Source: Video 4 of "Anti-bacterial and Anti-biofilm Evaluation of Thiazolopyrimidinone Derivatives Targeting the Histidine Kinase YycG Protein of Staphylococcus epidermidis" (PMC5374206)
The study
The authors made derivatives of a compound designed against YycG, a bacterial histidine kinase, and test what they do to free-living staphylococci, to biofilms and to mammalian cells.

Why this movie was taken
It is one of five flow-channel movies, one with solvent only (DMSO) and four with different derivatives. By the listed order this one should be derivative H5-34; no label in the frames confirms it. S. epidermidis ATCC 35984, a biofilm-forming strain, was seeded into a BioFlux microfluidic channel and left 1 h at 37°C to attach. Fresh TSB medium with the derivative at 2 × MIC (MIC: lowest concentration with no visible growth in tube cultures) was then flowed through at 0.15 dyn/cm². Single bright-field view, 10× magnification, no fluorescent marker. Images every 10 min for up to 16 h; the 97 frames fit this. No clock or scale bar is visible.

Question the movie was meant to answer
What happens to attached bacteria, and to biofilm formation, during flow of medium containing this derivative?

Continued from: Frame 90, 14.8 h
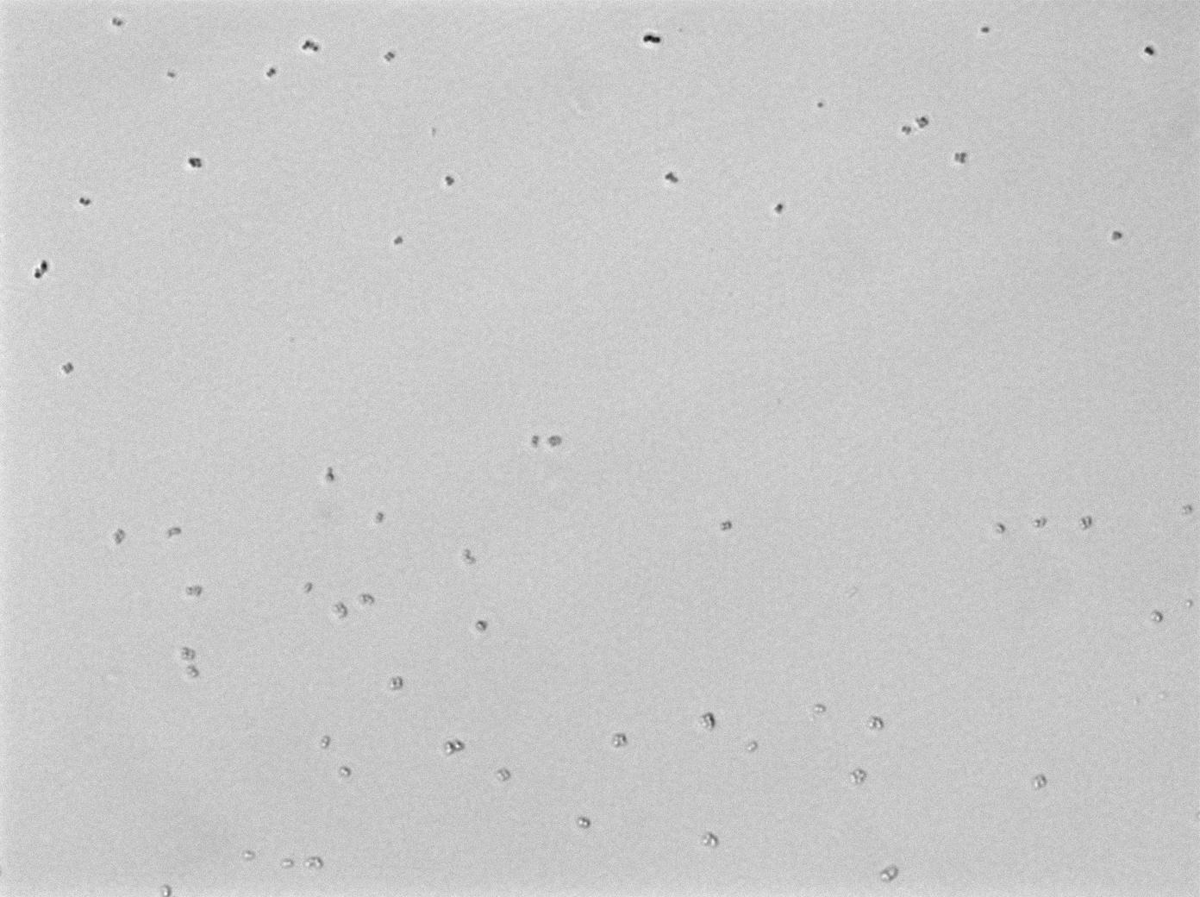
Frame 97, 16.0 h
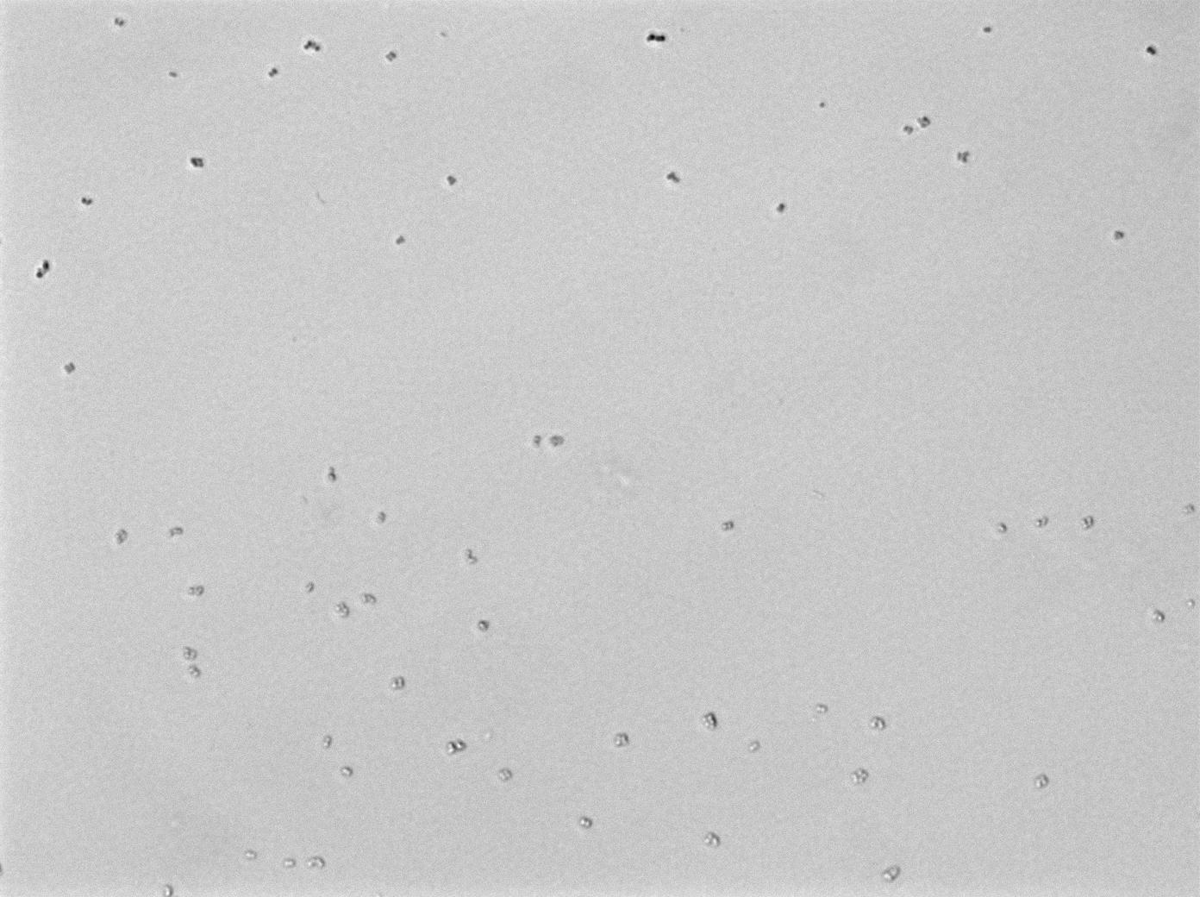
The founders end the movie arrested and anchored: every group in view kept its site, and none gained cells. Of roughly 80 groups at the start, about 60 remain, and most of the loss came in the first ten minutes, before inhibition was likely to act. In the solvent-only movie, surviving cocci have by now built a biofilm that blankets most of the field, so the derivative probably blocks biofilm by halting multiplication rather than by stripping attached cells.

The pair of pale bodies at far right, the likely products of a division, were both present at 15.0 h and both gone by 15.2 h, so no microcolony was left. Brief touch-downs have become commoner, about three per frame in this last hour against about one per frame in the preceding four hours; they include dark specks at 15.0 h and faint ones now. More free cells from regrowth upstream would explain this, though debris cannot be excluded.

Persistent outlines argue against widespread lysis of the founders, as YycG inhibition could produce, but other targets would look similar. Only a viability stain or regrowth in drug-free medium would show whether these cocci are dormant or dead.

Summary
*S. epidermidis* builds biofilm when attached cocci divide, glue daughters together with matrix, and hold against flow. Here, for the founders, only attachment persisted. Roughly 80 groups were present at 0.0 h; about 15 left within ten minutes, probably the weakly bound fraction. Later losses were few: two more by 0.3 h, a four-cell group just before 1.3 h, a faint founder at 3.3 h and another four-cell group soon after 9.2 h. About 60 remained at 16.0 h. Some clusters pivoted, shed cells or rearranged, mostly before 4.3 h.

No founder clearly gained cells or produced a microcolony, and their outlines persisted without evident lysis, so they were arrested or dead but largely anchored. Drifting cocci or specks rarely stayed beyond ten minutes. The exception was a pale arrival at 13.7 h, which held for over an hour, probably divided, and was gone by 15.2 h. Brief touch-downs rose from about one in every two or three frames between 4.5 and 10.8 h to about three per frame in the last hour.

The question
Most attached bacteria stay attached, do not multiply and form no biofilm during sixteen hours of flow. The solvent-only movie shows the contrast: cocci there divide roughly once an hour, make clusters of dozens of cells by about 3.5 h, and dense biofilm covers about nine-tenths of the field at 16 h. The arrest therefore goes with the derivative. The early loss does not, since about a quarter of solvent-only founders also left or shifted in the first ten minutes, against about a fifth here. Inhibition may not have held for every cell in the channel to the end. Bright-field cannot separate dormant from dead cells, show matrix or identify YycG as the target. No label confirms H5-34, and each condition is one field without replicates.

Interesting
First, arrest appeared without even one clear founder division. Blocking a regulator such as YycG might be expected to allow some growth while existing wall enzymes persist; silencing *yycF* in *S. epidermidis* delayed entry into log phase by hours (PMC5405149). A faster second effect, or founders already non-growing, is possible. Confidence: high in the absence of growth, low in the cause. Test: YycFG target-gene expression, membrane-potential dyes, *yycG* knockdown and drug washout.

Second, arrested cocci hold their places better than growing ones. By 2 h about three-quarters of the original sites were still occupied here, but only about one in eight in the solvent-only movie, where dividing groups release daughters and even large clusters are swept away. Growth and daughter separation, rather than shear alone, probably loosen these contacts, and mature attachment needs no growth. Confidence: moderate. Test: a non-YycG growth inhibitor, and *atlE* and *ica* mutants, at several shear rates.

Third, the dividing arrival and the rise in drifting objects may mark regrowth upstream. Similar pale bodies multiply late in the movie that should be derivative H5-33. Confidence: moderate for the division, low for its source. Test: plate the outflow, re-test the MIC of recovered cells and measure active derivative over time.

Lower-field founders became pale and hollow while upper-field founders sharpened. That opposite pattern favours focus drift, but swelling or leakage could be hidden; focus-stabilised imaging with propidium iodide would tell.

